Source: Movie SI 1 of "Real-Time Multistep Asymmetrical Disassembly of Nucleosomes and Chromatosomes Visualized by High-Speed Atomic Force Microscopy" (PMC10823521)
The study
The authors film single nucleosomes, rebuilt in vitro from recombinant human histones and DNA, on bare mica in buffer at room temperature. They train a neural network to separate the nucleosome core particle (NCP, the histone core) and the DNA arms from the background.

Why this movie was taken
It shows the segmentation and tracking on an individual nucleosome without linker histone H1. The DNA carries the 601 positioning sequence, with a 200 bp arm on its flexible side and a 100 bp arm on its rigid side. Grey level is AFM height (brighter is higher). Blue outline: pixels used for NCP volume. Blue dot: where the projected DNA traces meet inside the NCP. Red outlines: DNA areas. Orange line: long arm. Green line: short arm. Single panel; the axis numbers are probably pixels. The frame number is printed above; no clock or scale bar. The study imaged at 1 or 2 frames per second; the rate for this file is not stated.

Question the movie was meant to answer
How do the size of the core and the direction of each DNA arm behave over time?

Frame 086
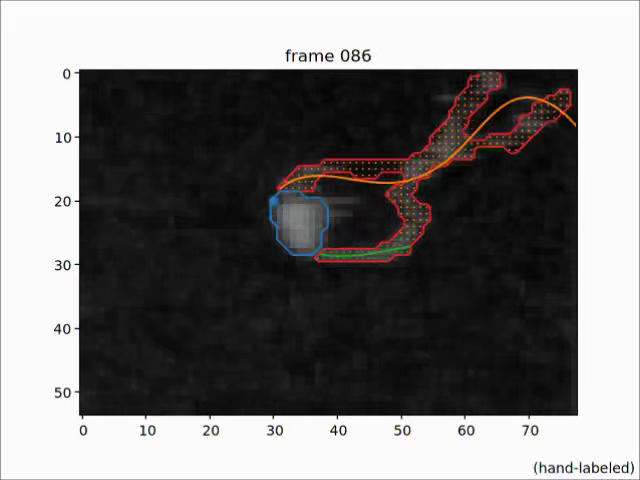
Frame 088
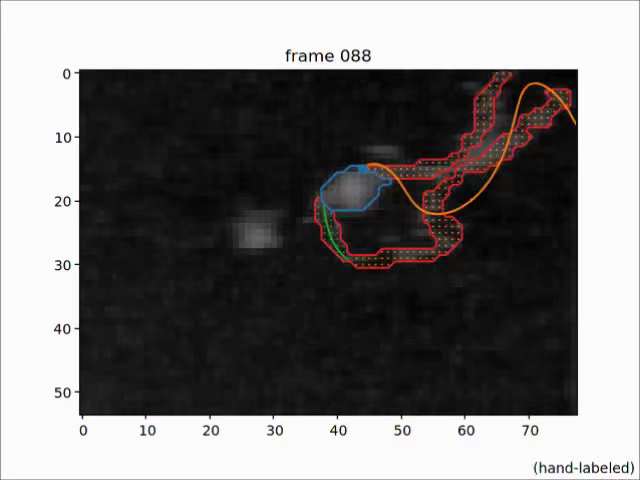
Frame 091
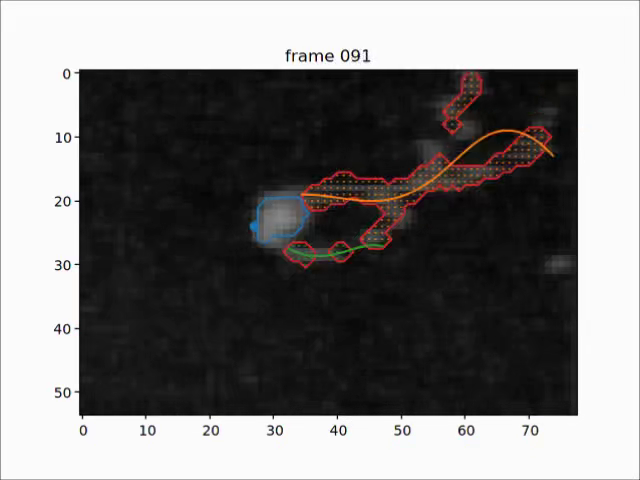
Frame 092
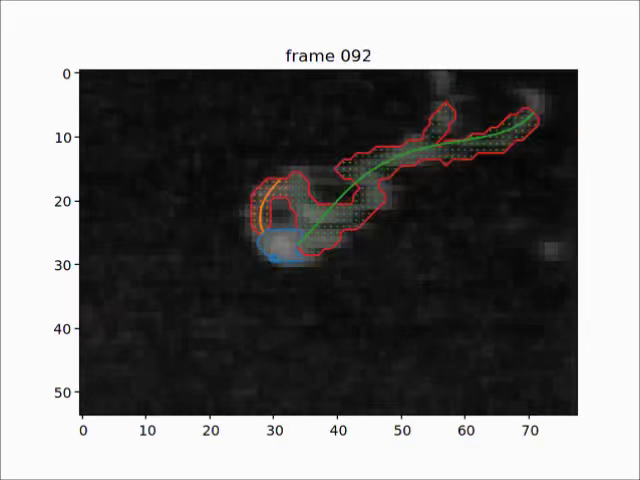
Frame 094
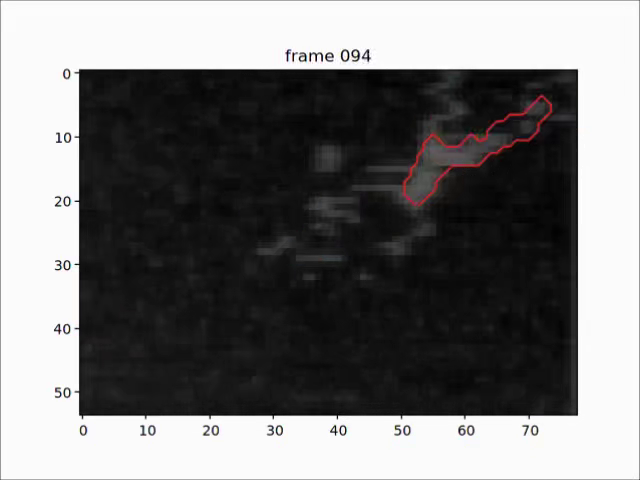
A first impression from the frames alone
Possible release and recapture of histones in view of the tip. Seen: the core drops from about 2.6 to 2.1 nm as a compact particle about 1.7 nm tall appears beside it, and a new curved DNA stretch runs from the core. At 090 the DNA-bound core vanishes while the separate particle rises to about 2.3 nm. At 091 a core of about 2.6 nm is back on the DNA near that particle's last position, with no separate particle beside it. Inference: the reciprocal height change fits H3-H4 material splitting off, gathering, then being recaptured. Stray material and a core moving during the scan could coincide to give the same record.

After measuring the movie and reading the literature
Ejected histone lump may rejoin its DNA
In one event in one nucleosome, a small lump appears beside the shrunken protein core, stays for four frames (about two seconds), and is gone when the core looks nearly full-sized again, which could mean the lump was taken back but could equally be a passing particle and a core that the scan briefly missed.

What cannot be settled comes first. Trace and retrace lines at 090 and labelled histones are not available, the volume balance gives a mixed answer, and this is one event in one molecule.

The first reader described the sight correctly. Through clock 086 a core about 2.5 nm tall sits at the head of a DNA loop. At 087 it is down to 2.0 nm and a compact lump 1.6 nm tall lies to its left. The lump stays for four frames. At 090 the core site shows only DNA-height material while the lump is 2.3 nm tall. At 091 the core is 2.48 nm and the lump is gone.

Does material leave the core? Probably. Core volume falls by about 50 units and the lump carries 34 to 50; the sums at 087-089 are 128, 131 and 137 against 132-150 before. Counting only height above DNA, the balance fails in 4 of 4 frames, because DNA and protein cannot be cleanly separated. The paper itself arrows this lump as an ejected dimer.

Does the rest of the core gather in the lump? The pixels do not say so. From 089 to 090 the lump grows taller but its volume stays at 50, and the total falls well short under either cut. An unrelated particle in 033-040 has similar volume and swings between 1.5 and 2.4 nm with no exchange. A core that moved or lifted during the scan is simpler; a similar loss and return occurs at 094-095.

Is the lump recaptured? Possibly. It disappears as the core regains 130 units, its cut-off lower edge hints that it moved during that scan, and the published trace climbs from about 80 to about 130 nm3. Against that, the core returns to its usual place, falls to 112 at 092, and strays come and go.

The figure jumps from 43.5 to 46.0 s, and the text says the dimer is ejected and disappears. The lingering lump and core recovery are in the movies but not discussed in the passages I read. Rebinding is already reported there for a hexasome and chromatosomes, and called rarer in nucleosomes. None of the 4 other movies opened gave a clean repeat; in the hexasome movie a lump beside the core is next seen on the DNA, but it first appears further off.

Overall: the sight is real, release is likely, recapture is open, and H3-H4 gathering is unsupported. Cause and histone identity are untested.

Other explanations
1. A passing stray coincides with core rearrangement (about 30%). For: an unattached particle in 033-040 (8 of 8 frames) has V 36-60, mostly in the event particle's range of 34-50, and its height wanders between 1.49 and 2.38 nm with no exchange with the core; another at 048 reaches 2.67 nm, V 61; a smaller one (V 19-27) is seen at 096-098. Against: it appears within about 20 nm of the core in the very frame when the core shrinks. With about three visits in 99 frames I put that coincidence at a few percent before allowing for an event picked out by eye (inference).
2. The 090 particle is the whole core, tethered by unseen DNA (about 15%; overlaps with 3). For: the core site is empty, height 2.30 nm is core-like, loop DNA is invisible. Against: V 50 is below any core frame (85 or more, part of it DNA), and it lies within about 3 px of the 089 particle.
3. Core lifted off or displaced during the raster at 090. For: broken DNA streaks, a mobile molecule (core x 34, 39, 42, 45 over 086-089), the repeat at 094-095. Against: no direct evidence; needs trace and retrace. Likely part of the 090 gap.
4. Tip-assisted removal and return. Not excluded. The authors argue the tip does not govern disassembly but admit occasional tip-DNA interactions.
5. Display artefact. Unlikely: blank-region volume is 0 and heights agree with Movie SI 2.

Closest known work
Nearest: PMC10823521 (source, opened). Same: this ejection at this frame, the volume trace, and rebinding in a hexasome and chromatosomes. Differs: treats this ejection as final. Left as new: only that the piece lingers for four frames and that the core recovers as it vanishes, in one nucleosome.
PMC7881002 (passages opened): HS-AFM of H2A.B and H2A nucleosomes; putative dimers detach from the larger complex and stay on DNA, while canonical H2A dimers are rapidly released, under probe scratching. Differs: dimers held on DNA, not a free lump returning to a tetrasome.
PMC6219519 (abstract only): FRET, reversible nucleosome transitions between microseconds and minutes. Differs: no image of a lost piece.
PMC10406861 (abstract only): spontaneous histone exchange between nucleosomes. Differs: exchange between particles.
PMC4623960 (abstract only): tetrasome assembly and handedness flipping. Differs: no imaged splitting and recapture.

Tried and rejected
Volume conservation with one threshold: rejected as sole evidence, since the answer changes with the DNA cut. My first draft said the 087-089 sums lay within the earlier scatter; two of three are just below it, now corrected. Registering distal DNA to remove drift: correlation errors 0.28-0.38 and erratic shifts, not used. Height rise at 090 as proof of gathering: rejected, a stray shows the same swings and the volume is flat. Nearness of the 091 core to the particle: weak, it is the usual core site. Movie SI 2 as replication: rejected, same recording. SI 4 as a clean replicate: rejected, the particle is first faint and further off (file frame 248), then nearer (253, 258), with no visible prior core drop; its volumes were not measured. Not run: trace and retrace at 090, labelled histones, full screening of the other movies.

